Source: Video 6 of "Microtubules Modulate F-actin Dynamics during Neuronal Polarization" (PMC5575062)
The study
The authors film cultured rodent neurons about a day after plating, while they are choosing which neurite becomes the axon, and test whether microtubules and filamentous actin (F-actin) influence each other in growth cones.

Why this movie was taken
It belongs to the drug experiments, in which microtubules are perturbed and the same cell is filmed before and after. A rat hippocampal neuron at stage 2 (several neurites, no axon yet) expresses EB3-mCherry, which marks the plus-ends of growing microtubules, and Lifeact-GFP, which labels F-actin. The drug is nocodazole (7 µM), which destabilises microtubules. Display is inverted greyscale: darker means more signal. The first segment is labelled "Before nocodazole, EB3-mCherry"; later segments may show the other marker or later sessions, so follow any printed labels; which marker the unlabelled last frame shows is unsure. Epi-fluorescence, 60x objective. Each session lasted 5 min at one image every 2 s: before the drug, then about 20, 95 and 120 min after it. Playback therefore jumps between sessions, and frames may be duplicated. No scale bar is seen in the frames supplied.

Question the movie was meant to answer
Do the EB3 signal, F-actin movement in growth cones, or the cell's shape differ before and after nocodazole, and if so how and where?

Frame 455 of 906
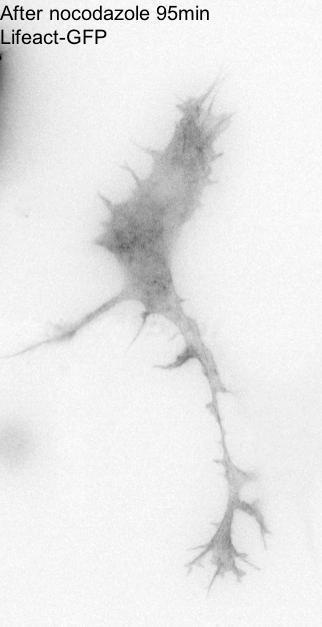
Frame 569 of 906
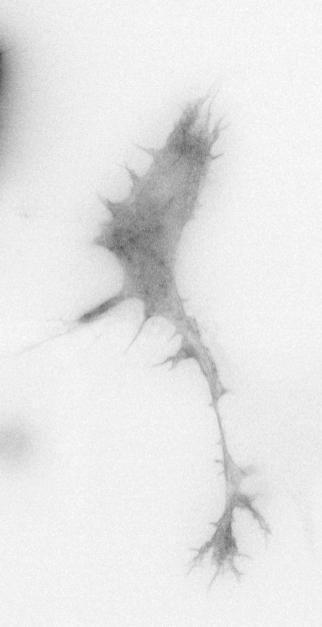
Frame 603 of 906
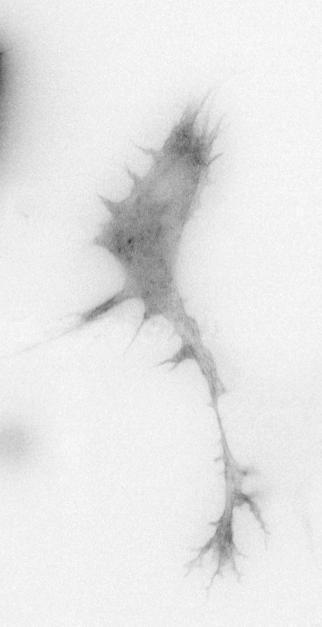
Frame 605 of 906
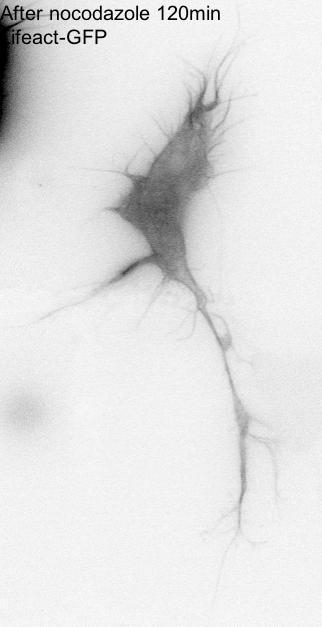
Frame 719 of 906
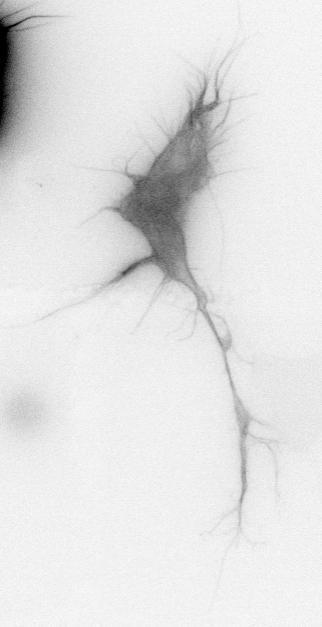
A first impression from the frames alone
One thin neurite condenses into a persistent F-actin-rich rod while its outer strand stays anchored. Seen: at 95 min the outer shaft thins to a strand within about 2.5 min, F-actin slides inward and a blunt Lifeact-dense rod forms. It is still there at 120 min, nearer the root, while the trailing strand reaches about as far as the neurite did before the drug. With EB3 at 120 min the same rod is paler than the soma, so volume alone does not explain its Lifeact density. Known: microtubule loss can raise RhoA-driven contractility through GEF-H1. Inference: the rod may be a local actomyosin cable, built in one neurite only. It could also be a jammed actin plug or a stress-type actin rod, although classical cofilin rods are often poorly labelled by F-actin probes. Milder withdrawal of this neurite also occurred before the drug.

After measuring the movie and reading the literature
A retracting neurite packs actin into a stump
In one neuron, about 95 minutes after a microtubule-destroying drug, one thin branch slid its contents inward into a short actin-rich stump and left a fine thread behind, which looks like already described neurite retraction; by 120 minutes the whole cell had nearly stopped moving, so the stump's persistence tells us little.

The mechanism cannot be tested here: there is no myosin label, inhibitor, recoil, cofilin stain, volume dye or vehicle control. What can be tested is whether the event is real and what shape it takes. It was filmed once: one neurite, one cell, one of four Lifeact sessions.

It is real. At 95 min the thin left neurite empties from the outside in. The outer shaft loses 74-83% of its signal and the proximal part doubles, under all six measurement settings, with a half-time near 136 s. A blunt edge moves about 3 µm toward the soma and a faint strand remains. Drift is under a quarter pixel. The same measure shows no inward transfer before the drug, at 20 min or at 120 min, so the suggested pre-drug withdrawal is not confirmed.

Total neurite signal changes by only -5 to +6%. The rod is thus mostly material already present, as expected when a neurite is reeled in. Volume alone is unlikely: the rod's Lifeact/EB3 ratio at 120 min is 1.82 against 0.80-0.87 in cytoplasm. But the rod is not special. The upper tip reaches 1.74 and the distal long neurite, nearest in width, 1.54. The knobs with low ratios are wider than the rod and are a poor control.

Persistence is weak evidence. At 120 min the whole cell changes by 0.064 over two minutes against noise of 0.038, where earlier Lifeact sessions give 0.21-0.29. The neighbour is nearly still and the paper's own 120 min kymograph is flat. Why the cell stopped is unknown. The strand leaves the crop, so its reach is untested.

Three of five other movies show a similar end form, judged by eye: a dense stump with a thin strand. None films its formation. One is after taxol, where the stump ratio is 2.2-2.3 against 1.1-1.2 in the soma, so the form is not specific to microtubule loss.

The paper shows the stump unmarked in Fig. 5a and measures only the long neurite; Fig. 6 and the supplement text do not treat it. The nearest opened paper, PMC4179426, describes LifeAct-labelled hippocampal axons retracting into an F-actin-rich bulb with a thin trailing remnant, driven by Rho, ROCK and myosin II. What is left as new is one example in a nocodazole-treated stage 2 minor neurite.

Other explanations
1. Distinct new actomyosin cable (about 8%). For: straight, about 2-fold above cytoplasm in Lifeact/EB3. Against: little new signal appears; the width-matched distal neurite (1.54) and upper tip (1.74) are nearly as enriched. Deciding tests not possible here.
2. Volume or thickness only (about 7%). For: EB3 is raised in the rod too; EB3 is not a clean volume dye; channels were filmed in sequence. Against: rod 1.82 versus cytoplasm 0.80-0.87 and thin filopodium 0.83.
3. Cofilin-actin stress rod (about 3%). For: whole-cell arrest at 120 min could reflect stress, which induces such rods. Against: it formed by sliding while the cell still moved. No cofilin stain.
4. Focus, drift or display artefact for the 95 min event (about 2%). Against: drift under 0.25 px, stable spot, smooth change within one session, absent from the same measure at 120 min.
Separate: persistence at 120 min is confounded by arrest; drug action, energy loss and death cannot be told apart.

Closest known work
Nearest: PMC4179426 (opened by passage): LifeAct in hippocampal neurons; after cannabinoid agonist, retracted axons show an F-actin-rich retraction bulb and a thin membranous trailing remnant, through Rho/ROCK and myosin II. Same: probe, cell type, bulb plus remnant, minutes. Differs: receptor agonist, older neurons, axons. Left as new: only that one stage 2 minor neurite does this in nocodazole.
PMC13538037 (opened by passage): neurite retraction accompanies condensation of myosin light chain patches; under CK-666 actin condensates move to the soma; nocodazole shortens neurites. Differs: no acute nocodazole film of a stump in the passages read.
PMC3907036 (opened by passage): loss of XMAP215 causes axon retraction rescued by blebbistatin. Differs: frog axons, no actin rod.
PMC3877059 (opened by passage): cofilin-actin rods in stressed neurons; a differently defined structure.
PMC5660205 and PMC2705188 (not opened, abstracts only): microtubule disruption narrows axons, or contracts other cells.

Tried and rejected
No duplicates among decoded frames. Session registration as a substrate ruler was rejected: spot and background seams shift by different amounts. Absolute Lifeact comparison between sessions was rejected because contrast is rescaled. The ratio 5.64 for the proximal long neurite was discarded because its background-subtracted EB3 is too small. My earlier statement that the knobs are equally thick was wrong: they are wider than the rod. 'In one neurite only' is rejected for Lifeact enrichment, which other tips share; it holds only for the filmed condensation. 'Withdrawal before the drug' was not confirmed by the redistribution measure.

